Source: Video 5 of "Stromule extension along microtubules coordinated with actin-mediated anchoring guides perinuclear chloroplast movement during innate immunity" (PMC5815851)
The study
Stromules are thin, stroma-filled tubes that extend from chloroplasts. The authors image them in leaf epidermal pavement cells of Nicotiana benthamiana and ask what microtubules and actin filaments do in their dynamics and in chloroplast movement.

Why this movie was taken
It is part of the drug tests on microtubules. Transgenic leaves express NRIP1-Cerulean (cyan; chloroplast bodies and stromules) and transiently express TagRFP-MAP-CKL6 (yellow; microtubules). Three separate samples are side by side: left, mock control (0.2% DMSO); middle, APM (20 µM); right, Oryzalin (300 µM). APM and Oryzalin are microtubule inhibitors, pressure-infiltrated into the leaf just before imaging. Frames are maximum intensity projections of confocal z-stacks, every 40 s for mock and Oryzalin and every 29 s for APM, so equal frame numbers may not mean equal times. The printed clock runs from 0 to 57 min 20 s. Many file frames are repeats. In the last frame the APM panel is blank and the Oryzalin panel is grey; the paper does not explain this. Each panel has its own scale bar; the values are not clearly legible.

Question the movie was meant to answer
Do stromules and microtubules change over time after inhibitor treatment compared with the mock control, and if so, how?

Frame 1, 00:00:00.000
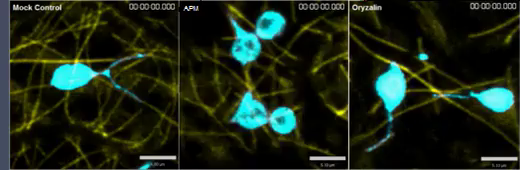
Chloroplasts in leaf epidermal pavement cells push out stromules, thin membrane tubes filled with stroma, into a cytoplasm laced with cortical microtubules. NRIP1-Cerulean fills the chloroplast bodies and tubes, while TagRFP-MAP-CKL6 marks the microtubules. Microtubules normally turn over by adding and losing tubulin at their ends. APM and oryzalin bind tubulin and block its addition, so existing filaments should shrink as they turn over. The experiment asks whether stromules need those filaments to extend or to hold their shape.

At the start, all three samples still have microtubules, so neither drug has yet cleared the array. The mock cell has a dense criss-cross network, and its chloroplast carries a forked stromule whose two branches spread among the filaments. The APM chloroplasts sit in two pairs with only short, tapered protrusions, so that sample begins with less stromule to lose. In the oryzalin sample, one chloroplast has a long, kinked stromule and a short beak against a microtubule bundle; a second chloroplast's stromule crosses a microtubule junction. These sites could be attachments, but a z-projection can also overlay structures at different depths. The small separate stromal body nearby may be a detached fragment or the tip of a tube too thin to see.

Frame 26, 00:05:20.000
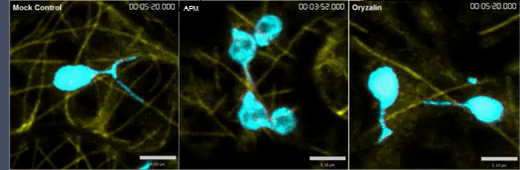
Microtubules are thinning in both drug-treated samples, but stromules are still remodelling rather than collapsing. Detectable filament length falls by about a quarter to a third in oryzalin and a quarter in APM, against a tenth in the mock, where turnover, bleaching or focus must contribute. Diffuse TagRFP-MAP-CKL6 rises in oryzalin as filaments go, so marker may be coming off lost polymer, but bright haze also sweeps through the mock at 2:00–4:40, as moving cytoplasm would.

One oryzalin chloroplast loses its beak beside the bundle between 2:40 and 3:20. Its opposite stromule had already shortened by 1:20, and the tip later flares into a triangle, as if held at more than one point. The neighbour keeps its stromule as the chloroplast body shifts and nearby filaments disappear. The small stromal body drifts toward that neighbour with no visible link, which favours a detached fragment.

In APM (clock 3:52), one chloroplast retracts its outer protrusion within a minute, regrows a short spur there, then extends a stromule toward the other pair along a surviving filament, so extension is still possible while some microtubules remain. The mock fork briefly sprouts a third, thin branch at 3:20–4:00 and loses it by 4:40, so branches start and fail within minutes without drug.

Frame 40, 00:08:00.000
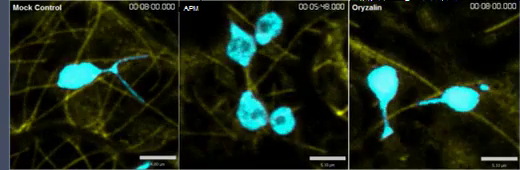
The oryzalin chloroplast on the crossing filaments moves as a whole in the direction of its stromule tip. Between 6:40 and 7:20 its body advances about a third of its own length, while the tip also moves ahead, by about a quarter of a body length, as the stromule swings into line with a surviving microtubule. By 8:00 the tip has slipped back along the filament and the tube is shorter, although the body still creeps forward. A tip that slides both ways is not firmly anchored, so transport of the whole plastid, perhaps actin-based, explains the advance better than a pull from a fixed tip. The small stromal body ends up displaced the opposite way, which strengthens the detached-fragment reading. The neighbour sprouts a side spur at 6:00 and loses it by 6:40, but keeps its flared tip.

In APM, the chloroplast withdraws its newly extended stromule over about two minutes (by clock 5:48), while the filament along its path remains visible. That filament's loss therefore did not trigger retraction. The same chloroplast sharpens its outer beak again.

The mock fork holds its branch point and lower tip while the upper branch straightens and lengthens. Microtubules remain in both drug samples, so this does not yet test complete depolymerisation.

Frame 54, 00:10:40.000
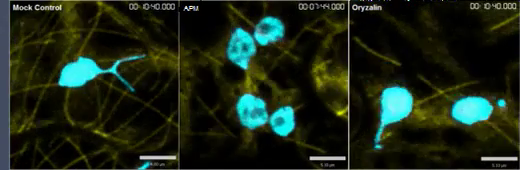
The remaining oryzalin microtubules are fragmenting, as the drug should cause, while both long stromules lose ground. The long filament between the chloroplasts develops a gap by 8:40 and is reduced to short pieces by 10:40. The chloroplast at the crossing draws in its stromule by 10:00, its tip retreating step by step along a filament that remains visible. Tip release or membrane tension therefore probably drove retraction, not loss of that whole track. The body begins to back away from the old tip site by 9:20, as the small stromal body moves the same way but farther; shared cytoplasmic motion or an unseen link could explain this, so detachment is less certain.

The other chloroplast's flared tip narrows to a small foot, then its body lunges about half a body length between 10:00 and 10:40. Its tip slides the same way by about half as much, and the neighbour and the small body shift with it, while the microtubules stay put. Moving cytoplasm, probably actin-driven, fits this better than a pull toward a fixed anchor.

In APM, chloroplasts blunt their points as the filament between the pairs becomes hazier. The mock fork persists in a dense array, although its lower branch shortens, so retraction needs no drug.

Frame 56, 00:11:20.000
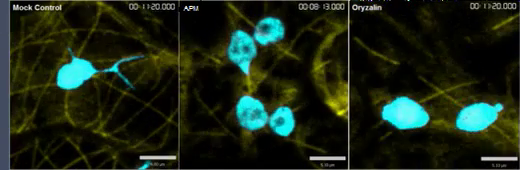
The oryzalin chloroplast that had just lunged now loses its stromule completely within one 40 s interval. Its body moves sideways and stretches, without closing on the old tip site, and its neighbour shifts the same way. The footed tip has probably let go, so tube membrane and stroma could flow back into the body. In Arabidopsis, stromules retract quickly when a contact with the endoplasmic reticulum breaks (PMC10726010), so the lost hold need not have been a microtubule. The crossed microtubules beside it persist, so this fast retraction did not wait for the nearby array to disappear. Local loss under the tip is still possible.

The neighbouring oryzalin chloroplast now has the small stromal body joined to its end as a knob. They may have been linked all along by a tube too thin to see, which weakens the detached-fragment reading, but fusion or simple contact in projection would look the same.

In APM (clock 8:13), one chloroplast pushes its beak back out toward the other pair, along the hazy filament remnant, so protrusion continues after partial microtubule loss. The mock chloroplast sprouts a new thin stromule from its side while keeping its fork, showing that initiation and maintenance occur together in a dense array.

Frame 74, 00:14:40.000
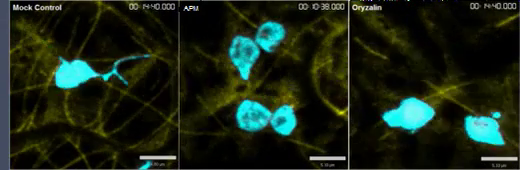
The mock chloroplast's new side stromule lengthens steadily to 14:00, then pulls back to a short beak within 40 s as the body stretches toward the fork. Its slow growth and fast retraction fit sustained pulling followed by tip release, with body movement perhaps contributing. The fork's upper branch lengthens while its lower branch shortens, so neighbouring stromules are controlled separately even in an intact array.

In oryzalin, the small stromal body separates from its chloroplast by 12:00, contacts it again at 12:40, then shifts along its flank. Staying close through these moves suggests a thin tether or shared cytoplasmic flow; the earlier join was probably not lasting fusion. By 14:40 this chloroplast has shifted and drawn out a pointed corner, roughly in line with the surviving microtubule it overlies, while its neighbour bulges into a lobe. The crossed microtubules persist, so local depolymerisation remains incomplete.

APM keeps a blunter beak (clock 10:38) as marker haze shifts between the pairs. Similar bands cross the mock at the same stage, so this is probably moving cytoplasm, with released marker at most a contributor.

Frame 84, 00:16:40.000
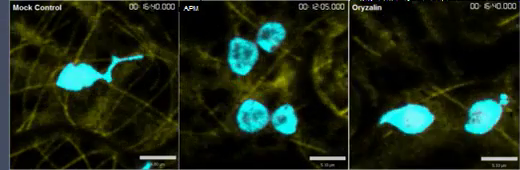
All three samples withdraw a protrusion, but only oryzalin visibly forms a new one. In oryzalin, the chloroplast overlying the surviving microtubule loses its pointed corner by 15:20, then swings across the filament by 16:00. The filament remains visible on both sides, so the tip probably let go without its track disappearing. Its neighbour draws its lobe into a curved, tapered beak away from the crossed microtubules, so deformation continues beside a thinned array, perhaps through actin-based pulling.

The small stromal body moves away from its chloroplast first; the chloroplast then turns toward it, and by 16:40 two beads sit between them or at its edge. This strengthens the case for a thin, beaded tether, though projection overlap remains possible.

The mock fork, stable until 16:00, loses its lower branch within 40 s while its upper branch kinks sharply, as if held partway along. In APM, the beak briefly lengthens (11:07), then retracts by 12:05 amid diffuse marker haze. Because the mock retracts too, this loss cannot be assigned to the drug.

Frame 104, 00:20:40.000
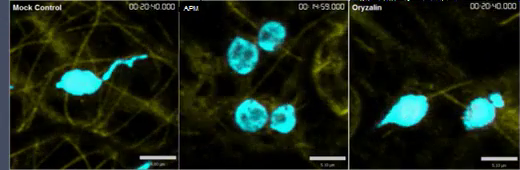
The oryzalin chloroplast holds its beak for the whole interval beside a shrinking array. The crossed microtubules persist, but the short arm beyond their crossing disappears by 20:00, consistent with shrinkage from an exposed end. By 20:40 the body tilts toward the crossing and the beak straightens, as if its tip were anchored, possibly to unlabelled actin.

The small stromal body moves off without a visible link by 18:00. At 18:40 the neighbouring chloroplast bears a lobe instead; by 20:00 a larger round body sits beside it. Repeated return fits an unseen tether, but this body could equally be a pinched-off lobe.

The mock stromule remakes its lost lower branch: a stub at the old branch point at 18:40 becomes a short branch by 19:20, then is gone at 20:00. The same site can thus be pulled out again, though not for long. The main tube keeps its far tip nearly fixed and by 20:40 carries a small side bump. The opposite pole draws out a beak, longest at 18:40, and then blunts it.

APM chloroplasts lack long stromules. Marker haze between them brightens, then fades by 14:59, so cytoplasmic movement or focus contributes.

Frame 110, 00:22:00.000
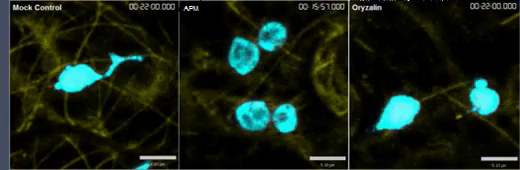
The oryzalin chloroplast at the crossed microtubules shifts across them within 40 s, and its round satellite swings round with it, sitting on its pole like a bud by 22:00. Moving together favours a physical connection, although shared cytoplasmic flow is still possible. Its departure uncovers the far arm of the microtubule, so that filament had persisted beneath it. A faint, thin stromule now trails from the rear and by 22:00 points toward a bright MAP-CKL6 spot that had been at the chloroplast's edge. The spot may be a microtubule remnant holding the tip, but projection overlap could also align them.

Its neighbour's body creeps toward its beak tip, which stays nearly still as the beak shortens and broadens, again fitting anchorage.

In the mock, the stromule is drawn into a sharp corner with a short spur by 22:00, probably a new sideways attachment or an incipient branch. In APM, one chloroplast loses a small bump and the rest barely change, although faint filaments remain.

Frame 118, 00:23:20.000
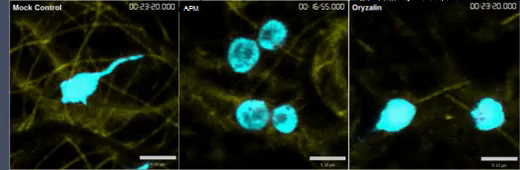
The oryzalin chloroplast at the crossed microtubules draws in both its protrusions and becomes more compact. Its thin trailing stromule shortens to a stub within 40 s, while the bright MAP-CKL6 spot it had pointed toward stays behind. If that spot held the tip, the hold has failed; chance alignment is equally possible. The round satellite shrinks to a small bud by 22:40 and is gone by 23:20, as if its stroma drained back through an open neck. This strengthens the case for continuity with the body, although the satellite could be hidden by overlap in the projection. The microtubules alongside persist, so neither retraction needed their complete loss.

The mock stromule loses its corner and spur, straightening while its tip stays nearly fixed. That fits release of a sideways attachment on a tube still anchored at its end; the spur did not become a lasting branch. The opposite pole forms short points. In APM, one chloroplast rounds up as its last corners disappear, with faint filaments still present nearby.

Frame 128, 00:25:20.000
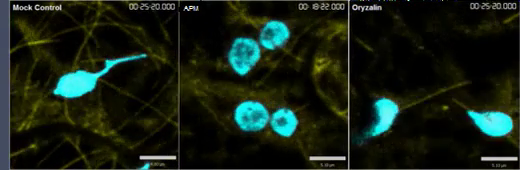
The oryzalin chloroplast on the shorter surviving microtubule makes protrusions again, so the shape changes continue beside a sparse array. By 24:40 it has a blunt point facing the former crossing and a small spur at the opposite pole, both close to the filament's line. By 25:20 the spur is gone as the body shifts toward it, while the point, nearly fixed in place, is drawn into a tapered beak over the filament. This fits a body moving away from a held tip, with the microtubule perhaps as anchor, though actin is unseen. The filament's free end retreats slightly, consistent with continued shrinkage.

Its neighbour backs off the longer microtubule, exposing more of it, and appears as a crescent beside a dim region; partial exit from the imaged volume could produce that shape.

The mock stromule kinks again midway while its tip holds, supporting repeated sideways attachment, and a small point at the opposite pole lengthens by 24:00, then retracts by 24:40. One APM chloroplast regains a short point, so its rounding was reversible.

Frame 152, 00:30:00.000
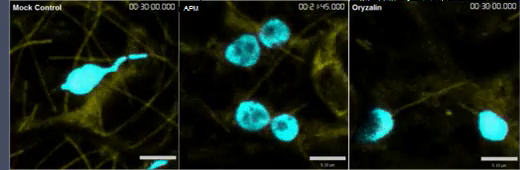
The mock stromule thins into segments and a gap opens near its tip by 29:20, leaving a short distal piece that stays nearly in place to 30:00. The tube may be severing, or a stretched neck may have become too thin to see. A microtubule now visible in line with that piece could hold it, though alignment in projection is not proof. Earlier, the midway kink straightens and the tube briefly shortens, while the chloroplast flank puts out a side stromule by 26:40 and withdraws it by 28:40.

In oryzalin, the beak narrows to a thin tip by 26:00, then merges into the body by 26:40, leaving corners roughly along the filament that blunt by 30:00. Both filaments persist but look fainter, so retraction again preceded complete microtubule loss.

APM chloroplasts gain and lose only short points. Diffuse MAP-CKL6 signal also spreads beside the mock chloroplast, so haze alone cannot indicate drug-induced depolymerisation; moving cytoplasm is likely.

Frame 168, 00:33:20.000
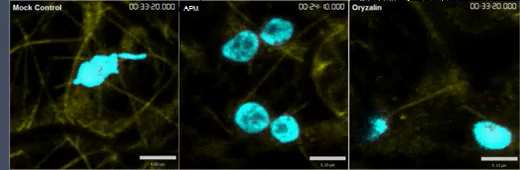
The mock chloroplast moves up its own stromule and takes the near segment into its body, while the far piece keeps its tip in place. The body creeps along the tube until 32:00. By 33:20 the bent near segment has merged into a broad shoulder, and the far piece reaches back almost to the body's corner. That favours a tube that stayed continuous through a neck too thin to see, over the severing suggested earlier, although contact or fusion after a break could look the same. The nearly fixed tip again fits anchorage, with microtubules nearby and actin unseen.

In oryzalin, the chloroplast beside the longer filament shrinks to a dim patch, probably leaving the imaged volume, and its neighbour broadens. Both filaments persist faintly. A bright MAP-CKL6 spot drifts toward the dim chloroplast, then slows; if this is the earlier spot, it is a poor candidate for a fixed anchor. One APM chloroplast sharpens a short outer point, but no long stromule forms.

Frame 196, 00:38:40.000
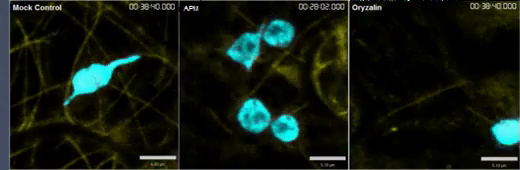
The mock chloroplast shows that its stromule is still one tube and then starts a second stromule at its opposite pole. The far piece joins the body as a continuous taper by 36:00, which further weakens the severing idea. Between 37:20 and 38:40, the rounded opposite pole draws out a thin, knob-tipped stromule among the microtubules and the body shifts the same way. The old stromule stretches behind it while its tip barely moves, so the body is probably held between two attachments.

One APM chloroplast also protrudes again, sharpening corners by 26:35. By 28:02 it is triangular, with one point toward the other pair and a thin process toward its neighbour, so pulling continues with few filaments left.

In oryzalin, the dim chloroplast brightens at 36:00–36:40 and disappears by 38:40, supporting movement through and out of the imaged region. Its neighbour drifts partly off the field, uncovering more of the shorter microtubule without trailing a visible stromule. Both filaments persist, while the haze beside the longer one comes and goes, as moving cytoplasm would.

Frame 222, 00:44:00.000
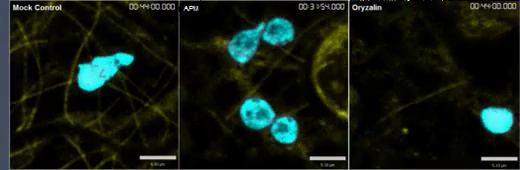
The mock chloroplast briefly stretches between two stromules, then loses the newer one while keeping its hold on the older tip. The new stromule lengthens beside a curved microtubule until 39:20, shortens by 40:00 and is absorbed by 40:40, although the microtubule remains. Tip release therefore does not require filament loss. The older stromule's tip stays nearly fixed while the tube shortens into a thick, necked knob and the body broadens, as if membrane and stroma had drained back. A small corner forms at the opposite end by 44:00.

One APM chloroplast loses its point toward the other pair by 30:27 but keeps its process toward its neighbour, becoming a teardrop; its protrusions are controlled separately. The other pair forms corners that blunt again within about a minute.

The oryzalin chloroplast stays at the field edge until 43:20, then moves inward over the shorter microtubule by 44:00, rounded and without a visible stromule. Movement thus continues in a sparse array without a visible leading stromule, probably on actin, which is unlabelled. The longer filament persists.

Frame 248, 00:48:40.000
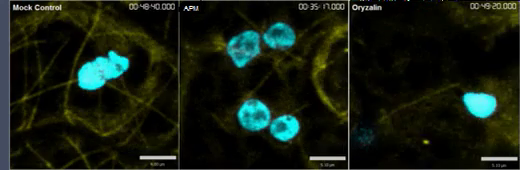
The mock chloroplast absorbs its long-lived stromule into the body. The necked knob becomes a thick taper by 44:40, then broadens by 48:00 into a lobe with a small point at its side by 48:40. The lobe stays near the old tip site, fitting stroma filling a tube still held at its end. The loss happens in a dense array, so it needs no drug. A diffuse MAP-CKL6 rim spreads around this chloroplast, probably cytoplasm moving into the imaged volume.

In oryzalin (clock 49:20), the chloroplast returns to the field edge, stays there until 46:40, then moves inward, elongates and approaches the surviving filament's end, forming a blunt corner there but no long stromule. Pulling probably continues through unlabelled actin. A dim stromal signal appears on the filament's far side, perhaps the lost chloroplast re-entering the volume.

One APM chloroplast loses its process toward its neighbour within 29 s, then becomes angular, so retraction need not end deformation.

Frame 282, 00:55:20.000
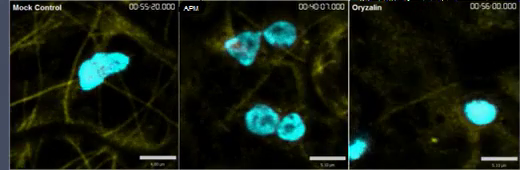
Chloroplasts in all three samples keep changing shape, but none regrows a long stromule. The mock chloroplast loses its side point by 50:00, then smooths the neck behind its lobe, most clearly between 54:40 and 55:20, leaving one wedge-shaped body. The old stromule is no longer distinct, with microtubules still around it. Its diffuse MAP-CKL6 rim disperses, supporting moving cytoplasm.

In oryzalin, the chloroplast's corner near the filament becomes a blunt point by 50:00 and is rounded off by 56:00. The filament persists, though fainter, so relaxation again precedes its complete loss. MAP-CKL6 haze spreads as a broad sheet by 53:20, then narrows to a strand beside the chloroplast, as shifting cytoplasm would. A bright chloroplast appears at the opposite field edge by 50:40 and moves slightly inward; it may be the earlier dim one returning to focus. Transport therefore continues, probably on unlabelled actin.

One APM chloroplast sharpens a point toward the other pair at 36:15 and loses it within 29 s, then re-forms it and sharpens an outer corner by 38:40, so brief pulls continue with few filaments visible.

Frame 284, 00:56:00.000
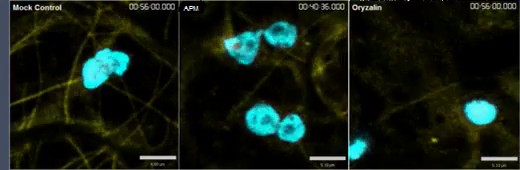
The mock chloroplast changes from a smooth wedge to a lobed shape within 40 s, so its envelope is still being deformed after its long stromule has gone. The rounded end draws slightly away from the neighbouring microtubule crossing, exposing more of the filament that leads toward it, while the far end stays nearly in place. The body shortens between them, a bump rises on one flank, and the far end bends into a short hook behind a new notch. Compression against an end that is still held could buckle the body this way, though uneven pulling by unlabelled actin or rotation in depth would look similar. The crossing itself persists, so local microtubule loss did not trigger the change.

In APM (clock 40:36), one chloroplast slightly blunts its point toward the other pair but keeps a thin process reaching its neighbour. Oryzalin repeats its 56:00 image, so it adds no evidence here.

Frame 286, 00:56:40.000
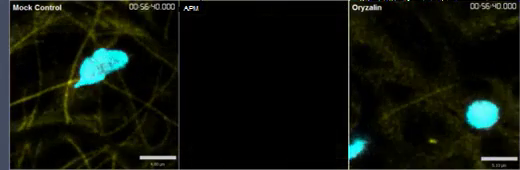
The mock chloroplast makes a protrusion again, drawing its rounded end into a tapered beak within 40 s. The beak comes up close beside the microtubule crossing that the same end had just backed away from, but stops just short of it. The far end stays nearly in place while its hook and notch smooth out, so the body now looks stretched between its two ends. Straightening under tension supports the earlier idea that the folds came from compression against a held end, though rotation in depth remains possible. The crossing may be near the tip's attachment site, but no contact is seen, and unlabelled actin could supply the pull.

In oryzalin, the chloroplast shifts slightly and becomes rounder, with no stromule. The nearby filament persists faintly, while the hazy strand beside the chloroplast fades, as moving cytoplasm would. The chloroplast at the field edge takes on a slightly more pointed outline. The APM panel is blank, so it says nothing about that sample's chloroplasts or microtubules.

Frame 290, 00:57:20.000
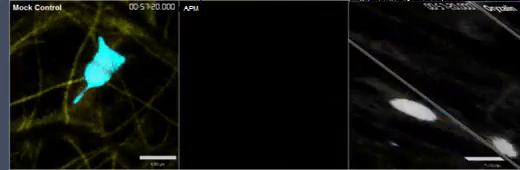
The mock chloroplast makes a stromule again, drawing its tapered beak into a thin tube with a slightly swollen tip within 40 s. Long stromule loss at 48:40 was therefore not the end of its activity. The tip has passed the microtubule crossing and runs beside the curved filament leading away from it, with a small gap between them. That filament may guide the tube through something unlabelled, but the stromule is not growing directly over it. The opposite end widens into two points: one stays near the old far end, while a new one projects toward the dense microtubules beyond it. The body narrows toward the tube, as expected of an envelope pulled from several places at once, probably by attachments to microtubules, unlabelled actin or both. Rotation in depth could account for part of the new outline.

The APM panel remains blank. The whole oryzalin image, including its label, is slanted and without channel separation, so its elongated chloroplasts and straight diagonal line are not evidence of stretching or microtubule regrowth.

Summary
Chloroplasts extend stromules, hold them at apparent attachment points and draw them back, while cortical microtubules offer possible tracks or anchors. In the mock, a forked stromule persisted until its lower branch was lost at 16:40; that branch re-formed briefly at 19:20. The other branch kept its tip nearly fixed for over 40 minutes, until the body absorbed it by about 48:00. New stromules formed at 11:20–14:00, 38:40 and 57:20, and the microtubule array, though dimmer, stayed a network.

In oryzalin, filaments thinned by 5:20, were fragmenting by 10:40 and were reduced to a few faint survivors by 25:20. Both long stromules were gone by 11:20. Later protrusions were mostly short beaks, plus a thin stromule at 21:20–22:00 that then shortened within 40 s. In APM, filaments became sparse by about 18:00 on its own clock. One stromule extended by 3:52 and withdrew by 5:48; afterwards only short points and a thin process toward a neighbour appeared. Chloroplasts kept changing shape in all three samples, probably helped by unlabelled actin.

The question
The movie answers partly. Detectable filament length falls by roughly half or more in oryzalin by 25 minutes and in APM by 18, against about a quarter or less in the mock. Some of every decline is bleaching, because persisting filaments also dim. Haze is no measure of polymer loss, since it drifts through the mock too. Long stromules disappear early in oryzalin and are not sustained in APM, whereas the mock keeps or remakes them (25:20, 57:20). This fits microtubules helping stromules extend and stay extended, but not being required for every protrusion. Causation is not shown: each treatment has one field with few chloroplasts, the oryzalin field starts with about a third of the mock's filament length, APM began with short protrusions, the mock also retracts, and several drug-sample retractions occurred beside surviving filaments. In another movie of this study, with actin disrupted, stromules also come and go among plentiful microtubules. The final APM and oryzalin panels are unusable.

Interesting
1. Chloroplast bodies move toward nearly fixed stromule tips (mock 30:00–33:20, oryzalin 20:40–22:00). The tip may be anchored and the tube may pull or guide the body. Other moves are different: at 6:40–7:20 and 10:00–10:40 in oryzalin the tip travels with the body, as in flowing cytoplasm. Actin or contacts with the endoplasmic reticulum, whose breakage is followed by quick retraction in Arabidopsis (PMC10726010), could be the anchor. Moderately sure of the motion, unsure of the force. Test: label actin, microtubules and endoplasmic reticulum, cut the stromule by laser and look for body recoil.

2. A few microtubules outlast oryzalin for most of the hour (25:20, 44:00). Others also found that oryzalin left some microtubules (PMC10449215). It binds free tubulin, so stable filaments can resist it (PMC12693804); bundling or MAP-CKL6 itself might stabilise them, or the drug may reach them poorly. Fairly sure they persist, unsure why. Test: use a tubulin marker at low expression, measure end dynamics and vary the dose.

3. A small stromal body repeatedly leaves and rejoins an oryzalin chloroplast (10:40–16:40), with beads between them at 16:40. A thin tether could connect them, but shared cytoplasmic flow or overlap could mimic this. Low to moderate confidence. Test: label the envelope, image faster in three dimensions and photobleach one body to see whether stroma exchanges.

